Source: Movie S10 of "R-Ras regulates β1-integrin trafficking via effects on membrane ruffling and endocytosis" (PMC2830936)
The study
The authors use live fluorescence imaging of cultured cells to examine how the small GTPase R-Ras relates to the plasma membrane and to the location and trafficking of β1-integrin, an adhesion receptor.

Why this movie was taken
GFP-VSVG (vesicular stomatitis virus G protein) was imaged as another plasma membrane protein, for comparison with GFP-β1-integrin. The cells should be NMuMG (normal mouse mammary gland) cells stably expressing GFP-VSVG; the caption mentions no siRNA. Green reports GFP-VSVG. Single panel, widefield epifluorescence, deconvolved with a no-neighbors algorithm. The stated acquisition is one image every 30 s for 30 min, but this file has 50 frames, so the exact timing is uncertain. No clock or scale bar is visible in the supplied frames.

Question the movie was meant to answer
How is the green membrane marker distributed in the cells, and how do its distribution and the cell edges behave over time?

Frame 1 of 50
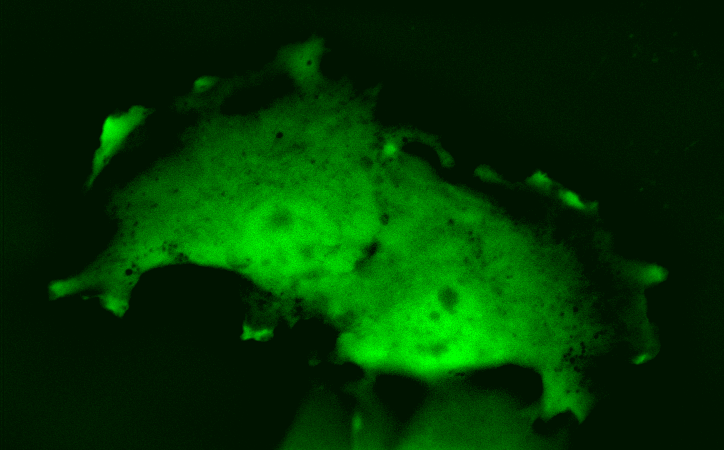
Two spread epithelial cells, probably NMuMG mammary cells, lie side by side along a faint seam with small gaps, and dimmer neighbours touch their lower side. VSVG is a viral transmembrane glycoprotein that, in other work, travels from ER through Golgi to the plasma membrane. It has no known role in matrix adhesion, so it can show whether the edge behaviour of β1-integrin is particular to that receptor or shared by any membrane protein as actin pushes the edge out and contractility pulls it back.

Both cells already look spread and polarised. Smooth concave margins strung between attached corners suggest contractile tension, while the opposite, broader margins carry bright, separate patches, probably ruffles or thick protrusions joined to the body by lamella too thin to register.

The GFP signal itself is unexpectedly diffuse. It is strongest around the thick cell centres, shows no clear Golgi or continuous membrane outline, and leaves small dark holes, probably vesicles or vacuoles that exclude it. Larger dark spots within the bright centres could be nucleoli. This resembles GFP filling the cell volume more than a membrane protein, although widefield blur over both cell surfaces could contribute. Bright edges may therefore report thickness rather than VSVG enrichment. One frame cannot show which edges are advancing.

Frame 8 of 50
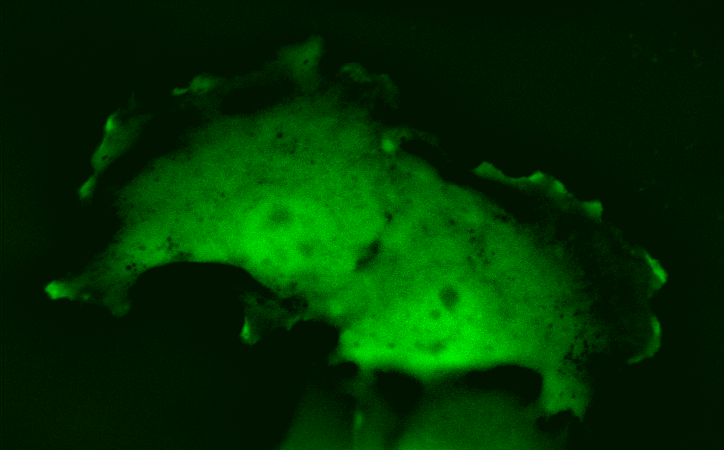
Both cells are remodelling their broad outer margins while their nuclei and concave margins stay nearly still, so the activity is local ruffling rather than migration. The left cell's thick, bright patch fades progressively after frame 3 to a thin rim, losing about half its signal with little net advance, as if a ruffle had flattened into lamella. Meanwhile, the right cell's separate patches join by about frame 5 into a scalloped ridge, and its far margin dims and then brightens again within these few frames. The small foot at the seam end of the left cell's concave edge does the same, whereas the foot beside that cell's tapering corner fades and stays dim. A new ruffle rises near the top of the cell-cell seam from about frame 5.

Such fast, unsynchronised cycles fit actin polymerisation repeatedly lifting and folding the edge, with adhesions probably holding the concave margins under tension. The interior GFP stays diffuse, with no visible stream of carriers feeding the bright sites. Local folding or thickening is therefore the simpler explanation than targeted VSVG delivery, although vesicles below detection remain possible.

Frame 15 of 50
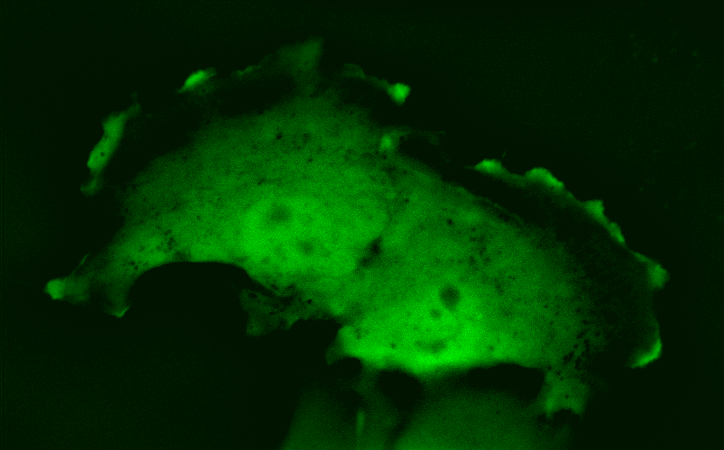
Both cells keep ruffling in place: their outer margins rebuild while nuclei, seam and concave edges barely move. In the left cell, a lacy fringe near the top of the seam gathers into a compact bright knob between frames 11 and 13 and stays there, probably a lamellipodium folding back on itself. The same cell's far-side patch thickens again from about frames 10–11, so the flattening I described earlier was one phase of a cycle, not a settled state, and its upper patch about doubles in brightness between frames 12 and 15. Its small foot at the seam end of the concave edge, by contrast, loses its bright tip.

The right cell's scallops thicken and spread along the margin, filling much of the gap between them with little outward gain. Its lower outer corner dims by frame 10, then returns as a thin rim that is bright by frame 15. Local actin assembly and collapse, independently timed, would explain this. The lamella behind the ridges stays dim, with no visible GFP-VSVG carriers crossing it, which still favours folding or thickening over targeted delivery.

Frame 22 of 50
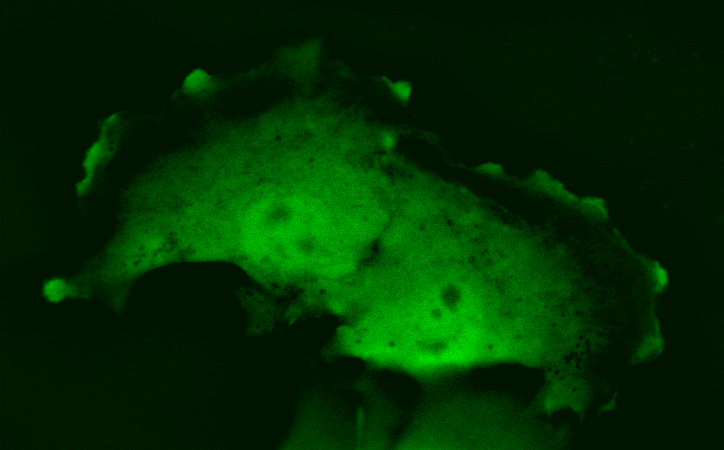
Both cells go on recycling their edges without moving their bodies, but the active sites have shifted. In the right cell, the scalloped ridge breaks up: its lower stretch fades by frame 19, leaving separate folds, and the bright rim at the lower outer corner broadens and dims as if a ruffle were flattening. Meanwhile the far margin between them thickens by frames 21–22. Beside this cell's lower leg, a thin curved protrusion appears at frame 18, is brightest at frames 20–21 and is already fading by frame 22. The leg itself has lost about a third of its signal since frame 1, beyond bleaching, so it is probably thinning.

In the left cell, the upper patch spreads along the edge, then gathers into a compact knob by frames 21–22. The far-side patch thins and re-forms as a narrow rim slightly farther out. At the tapering corner, the tip swells into a bright, rounded bulb from about frame 18 while the neighbouring small foot fades. The tip does not pull back, so cytoplasm probably thickens there as the foot thins; the concave margin holds, so the main anchors seem intact.

Bright sites spread or compact in place, with no visible carriers arriving, which again suits changing thickness or folding better than VSVG delivery.

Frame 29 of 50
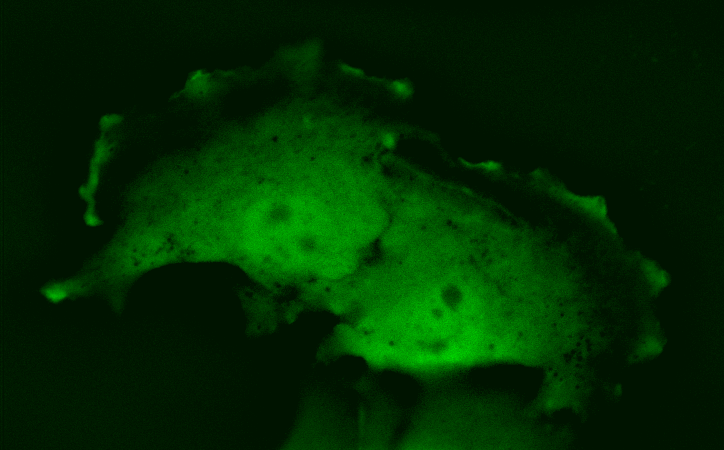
Both cells keep rebuilding their edges over stationary bodies, and one strong new ruffle rises while others draw out into thin rims. In the right cell, the scallop nearest the far margin nearly doubles in brightness from frame 22 to frame 26, then subsides by frame 29. The far-margin ruffle broadens and dims, and the lower corner brightens briefly around frames 25–26 before fading. The curved protrusion beside the lower leg shrinks to a faint spot. From about frame 23, a dim veil spreads from this cell's inner corner into the gap below the seam, probably a small lamellipodium pushed out by actin. Near the top of the seam, the thick edge of the cell body thins into a dark zone beneath a fine border.

In the left cell, the far-side patch narrows and lengthens toward the tapering corner, ending in small knobs by frame 29. The upper knob flattens along its edge from about frame 24, and by frame 27 a thin rim runs from the knob near the seam toward the cell's top. The rounded bulb at the tapering corner becomes a pointed tip.

The veil is fainter than the ruffles, as thickness-dependent signal predicts, and the interior GFP-VSVG remains diffuse.

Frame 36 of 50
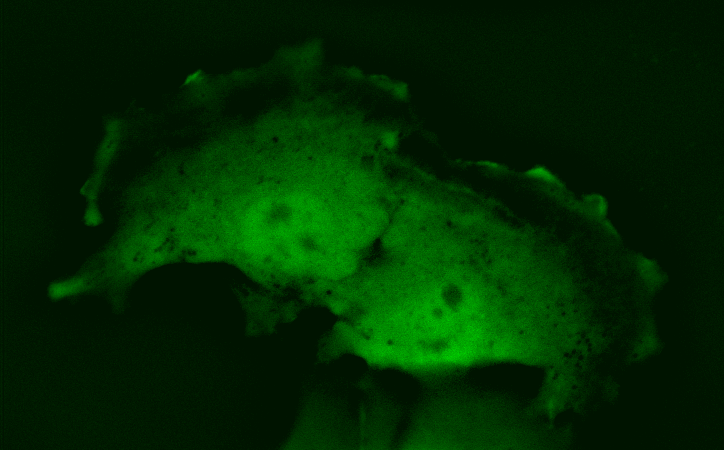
Both cells keep their bodies anchored while individual ruffles collapse and new ones rise nearby. On the right cell, the ruffle nearest the seam fades into a thin rim, while the next scallop brightens from about frame 33 and is strongest by frame 36. The ruffle beyond it dims by frames 33–34, then re-forms as a compact knob. Neighbouring stretches of one margin therefore cycle out of step, as expected if actin assembly and collapse are controlled locally. The far margin broadens and dims. The thinning lower leg draws out a fine strand from about frame 31, which by frames 35–36 reaches the dimmer neighbour.

In the left cell, the far-side rim and the knob near the seam soften, probably flattening, while the upper knob fades and then sharpens into a small fold. The tapering corner becomes blunt and shortens slightly, yet the concave margin holds, so its attachment has probably slipped or remodelled rather than detached.

Between the cells, the dark gap along the seam deepens almost to the level outside the cells, while nucleoli hardly change in contrast. The cells are probably thinning or separating there; focus alone is an unlikely cause. Interior GFP-VSVG remains diffuse.

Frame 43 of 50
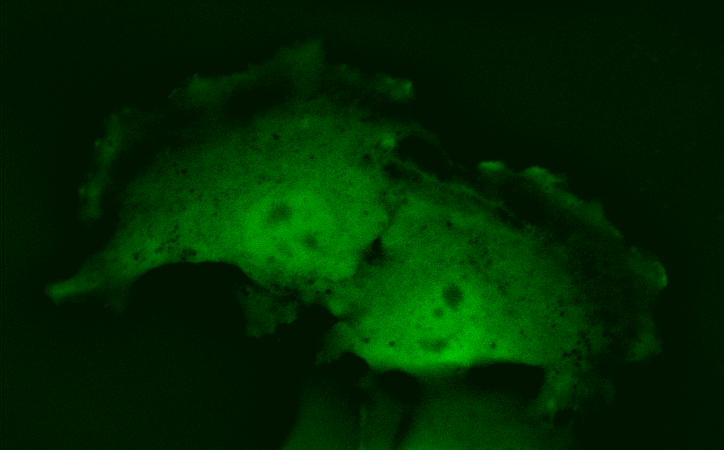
Both cells still ruffle in place, and the right cell gives the clearest example of one site restarting. Its ruffle nearest the seam, already a thin rim, almost disappears by frames 38–39, then gathers into a compact patch that is bright by frame 41. Over the same frames the neighbouring scallop dims and spreads and the knob beyond it flattens, while a small fold forms at the far margin by about frame 39 and persists. Locally timed actin assembly, followed by collapse, would explain these opposite phases along one edge.

In the left cell, the far-side rim breaks into faint pieces and loses its end knob, and the upper fold fades, but the fringe near the top of the seam tightens into a small knob. The tapering corner dims and narrows, yet the concave margins hold.

The centre of the gap along the seam is now as dark as the area outside the cells, and the whole gap keeps darkening relative to its flanks. A small opening has probably formed, or only very thin lamella is left there. GFP-VSVG inside the cells remains diffuse, with no carriers visible approaching the renewed ruffle.

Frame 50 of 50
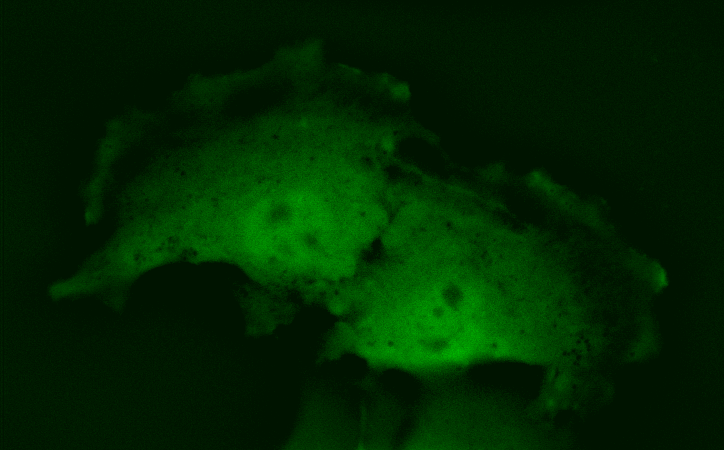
Both cells finish as they began, with ruffles turning over at the edge while nuclei and concave margins hold. In the right cell, the renewed ruffle nearest the seam fades to a faint veil by frame 50, completing another rise and collapse. The neighbouring scallop brightens slightly around frames 44–45, then narrows, while the far-margin fold brightens by more than half between frames 46 and 49, so a strong new ruffle can still rise. In the left cell, the broken far-side pieces rejoin into a narrow rim with an end knob from frames 46–47, so the knob's earlier loss was temporary. The fringe knob at the seam softens slightly. The right cell's lower leg now holds about half of its starting signal, after allowing for bleaching.

Repeated local actin assembly and collapse, with adhesions probably restraining the body, would explain edges this busy without net migration.

GFP stays diffuse to the end, including over the nuclei, where probable nucleoli exclude it, and no carriers reach the ruffles. The thinnest lamella stays below a tenth of the body's brightness, as a volume-filling label would. Edge brightness therefore most simply reports folding or thickness. This pattern is atypical for VSVG, so free GFP or a mismatched file remains possible.

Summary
Spread epithelial cells push out thin lamellae by actin assembly, fold them into ruffles when they fail to hold, and resist their own contractility through adhesions. Here two touching cells, probably NMuMG, ruffle along their convex free margins for all 50 frames (about 25 min if frames were 30 s apart). Their nuclei and concave margins shift only slightly, so there is no net migration.

In the left cell, the thick far-side patch of frame 1 becomes a narrow rim by frame 29, and a knob gathers near the seam by frames 11–13. In the right cell, separate patches join into scallops by about frame 5, then break up and restart out of step: the scallop nearest the far margin surges at frames 23–27, and the ruffle nearest the seam nearly vanishes by frame 38, is bright by frame 41 and is a veil by frame 50. The left cell's tapering corner swells, points and shortens slightly, but its main anchors appear to hold. The bodies are not wholly static: the right cell's lower leg loses about half its signal beyond bleaching, and the gap along the seam deepens. Molecular drivers are inferred; actin and adhesions were not labelled.

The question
The movie answers partly. Edge behaviour is clear: ruffles form, shift, flatten and re-form locally (compare frames 1, 15, 29, 36 and 50; frames 38–50 show one restart), with little net advance.

Distribution is less clear. The GFP signal is diffuse and strongest over thick cell centres, is present over nuclei, and brightens at ruffles above lamellae that stay below a tenth of the body's brightness. No continuous membrane outline, Golgi or carriers are visible. The same study's GFP-β1-integrin movie instead shows puncta and a lamella about as bright as the thicker cell region. Edge brightness here therefore probably reports folding or thickness, not VSVG delivery, though fast or small carriers could be missed. This pattern is atypical for VSVG, which in other work passes through the Golgi to the plasma membrane [PMC12000689], and with the file match uncertain, the movie cannot support a firm comparison with β1-integrin.

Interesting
1. GFP fills the nuclear regions but is excluded from probable nucleoli, whereas GFP-R-Ras in the same study leaves some nuclei as dark voids. Much of this GFP may be soluble, through cleavage, free expression or a mismatched file. Moderately to fairly sure; blur from membrane above and below could contribute. Test by confocal sectioning, anti-GFP blot and surface VSVG staining.

2. Most compact ruffles give way to a fainter, more continuous fringe by frame 50. The cells lose about half their signal to apparent bleaching, but the left far-side patch loses about two thirds more on top of that. Ruffling may be weakening, perhaps from light stress or waning stimulation, although the far margin of the right cell still brightens at frames 47–49. Moderate confidence in the fading, low in the cause. Test with a volume-dye ratio, an actin reporter and lower light doses.

3. The gap along the seam deepens, mostly over frames 29–40, until its centre matches the area outside the cells, and the right cell's body edge near the top of the seam thins. Nucleoli change little in contrast, so focus is unlikely to explain it all. The junction may be under tension and partly opening, or overlapping edges may be withdrawing. Moderate confidence in the change, low in the cause. Test by imaging E-cadherin with a membrane marker, with and without myosin inhibition.

